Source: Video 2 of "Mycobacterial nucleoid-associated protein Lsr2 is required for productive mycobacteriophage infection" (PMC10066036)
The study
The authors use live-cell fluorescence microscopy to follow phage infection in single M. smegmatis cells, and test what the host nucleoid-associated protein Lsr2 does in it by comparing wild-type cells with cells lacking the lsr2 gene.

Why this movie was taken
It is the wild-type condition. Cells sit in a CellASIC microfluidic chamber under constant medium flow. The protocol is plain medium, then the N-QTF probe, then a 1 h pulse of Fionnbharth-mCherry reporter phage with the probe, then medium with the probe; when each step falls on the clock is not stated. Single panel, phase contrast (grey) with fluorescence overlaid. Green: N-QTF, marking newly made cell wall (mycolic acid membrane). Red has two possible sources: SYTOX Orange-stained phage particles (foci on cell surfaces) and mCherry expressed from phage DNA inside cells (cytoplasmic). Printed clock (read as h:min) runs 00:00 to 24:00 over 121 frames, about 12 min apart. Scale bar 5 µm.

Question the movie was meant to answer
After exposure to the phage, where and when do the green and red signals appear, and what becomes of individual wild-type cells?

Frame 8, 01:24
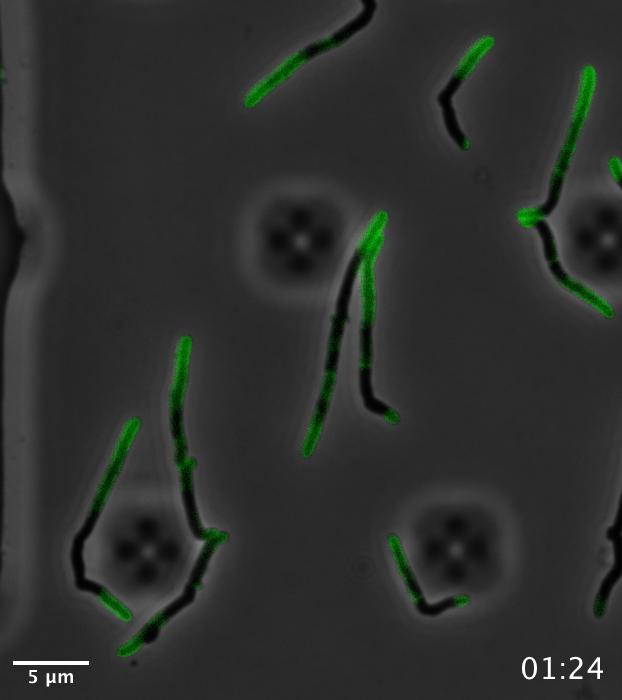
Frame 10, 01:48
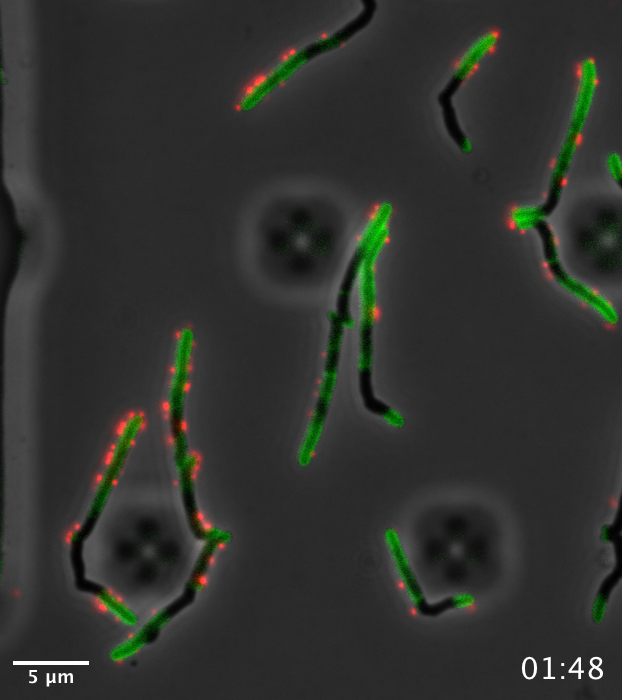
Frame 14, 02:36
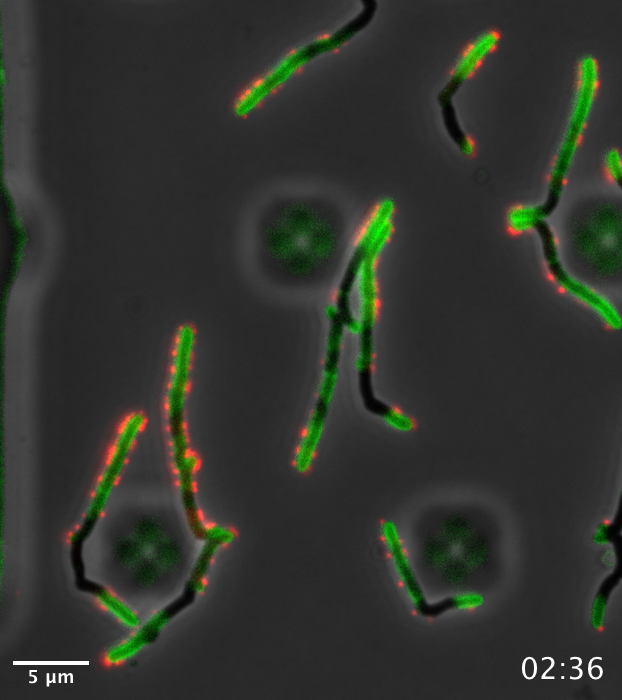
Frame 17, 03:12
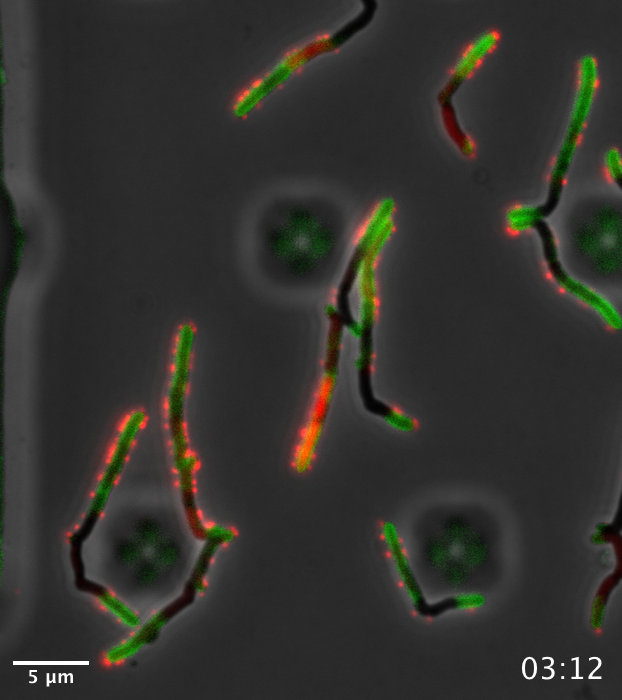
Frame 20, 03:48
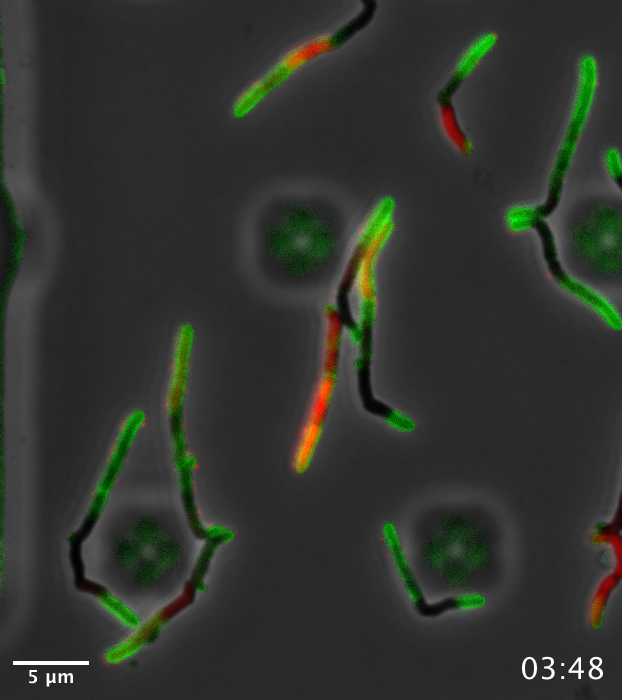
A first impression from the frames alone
Phage particles bind mainly to recently labelled envelope. Seen: at 01:48 strongly N-QTF-labelled stretches carry many more foci than unlabelled sidewall (about 1.4 against 0.15 per µm in my counts), sometimes changing within one cell. The bias persists as more particles arrive. Established: mycobacteria insert new mycolate envelope near their poles. Inference: new envelope exposes receptor, or older wall masks or loses it; flow and chamber position may add to differences between cells.

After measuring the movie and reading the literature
Phages stick mostly to freshly made cell wall
Virus particles that infect a mycobacterium land about three times more densely on recently built stretches of its surface than on older wall, as the paper itself already shows.

The cause of this pattern cannot be tested with these files: no receptor is visible, flow was not reversed, and every movie I measured contains the probe. What can be tested is where the particles land.

Mycobacteria build new envelope mainly at poles and septa (established knowledge). Here a green probe marks new mycolate before stained phage particles arrive. I read the green pattern from frame 8, when no phage is present, and counted red foci later. At 01:48 labelled wall carried 1.35 foci per micrometre and unlabelled wall 0.40; random sliding of foci around each cell cluster gave 41 on labelled wall against 66 seen, p about 0.002. The first reader's labelled figure holds; its unlabelled figure, 0.15, is too low.

Density was higher on labelled wall in 6 of 6 eligible clusters in this movie and 19 of 19 across this movie and Videos S3, S4 and S5, which include the lsr2 mutant and a second phage, BPs. Two clusters with three or four foci fell below my cut and went the other way at that frame, giving 19 of 21 without it. Two clusters also showed no positive correlation between red and green along their length.

The bias survives removing the outer 2 micrometres (1.32 against 0.41), so tips merely catching particles is unlikely. Foci are even left and right; the excess above the cell axis is weak (58 against 39, p = 0.07). Most Fionnbharth foci stay put from frame to frame, so drifting to poles after landing is unlikely for that phage. BPs foci persist less, and there I cannot exclude it. Video S1 is a crop of this movie and adds nothing independent.

More, or better exposed, receptor on new wall is the likeliest reason, but that is inference; masked old wall would look the same.

None of this is new. The source paper states in its abstract that mycobacteriophages preferentially adsorb at sites of new wall synthesis, gives it a Results section and offers the receptor explanation. Fig. 2 is titled with it and plots it for both strains, Fig. 1a draws polar and septal receptors, and Fig. 3c reprints this movie.

One small residue: the paper says phages do not bind old wall, while I count a lower but clear density there. I first saw the preference weaken as particles accumulated, but when label is read in the same frame the ratio falls only from 3.8 to 2.8, and with a strict threshold from 3.7 to 3.4, so I drop that. Later work shows BPs needs the glycolipid TPP, whose exporter is spread along the cell; how that fits BPs binding to new wall is left open here.

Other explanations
1) Flow or chamber position as main cause (about 5%). For: load differs between cells; foci lie above the axis more often than below in the main movie (58 v 39, p = 0.07). Against: left/right is even (62 v 58, p = 0.78); bias is within clusters and in four fields. Flow direction is not stated in the movie, so this is an indirect test.
2) Tips simply catching particles (about 5%). Against: bias persists away from path ends; inner tips inside touching clusters are not removed by that test.
3) Landing elsewhere, then moving to poles (about 3%). Against: Fionnbharth foci stay within 3 px between frames in 52-85% of cases v 3-7% by chance. For BPs persistence is only 19-40%, so this is not excluded for BPs.
4) Red bleeding into green (under 2%): excluded for the main movie because label was read before any red. Probe-modified wall binding phage (about 5%): untestable here; Fig. 2f electron microscopy shows tip binding and its legend mentions no probe.
5) Old wall masked or receptor lost (about 30-40% as the molecular cause): not distinguishable.

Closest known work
PMC10066036 (source; opened): same cells, same finding, same explanation. Differs only in measure (N-QTF intensity near phage v foci per um) and in the wording 'not at regions of old cell wall', where I count a reduced, non-zero density.
PMC10465359 (opened, opening 12,000 characters read): BPs and Muddy need the surface glycolipid TPP, suggested as a co-receptor; a search of it for 'Fionnbharth', 'pole' and 'new cell wall' found nothing. Same: adsorption of BPs. Differs: no wall-age mapping found.
PMC10148836 (opened, passages): MmpL10, the TPP-precursor exporter, is spread more evenly than polar MmpL3. Same: new v old envelope. Differs: no phage passages found.
Left as new: nothing beyond counts.

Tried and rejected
A declining preference as new wall fills: weakened by same-frame label and stricter thresholds. One-sided flow: no significant asymmetry, above/below p = 0.07. Migration to poles: not seen for Fionnbharth; not excluded for BPs, whose foci persist less (19-40% v 6-12% chance), possibly from weaker foci and detection noise. S1 as an independent repeat: rejected, it is a crop.

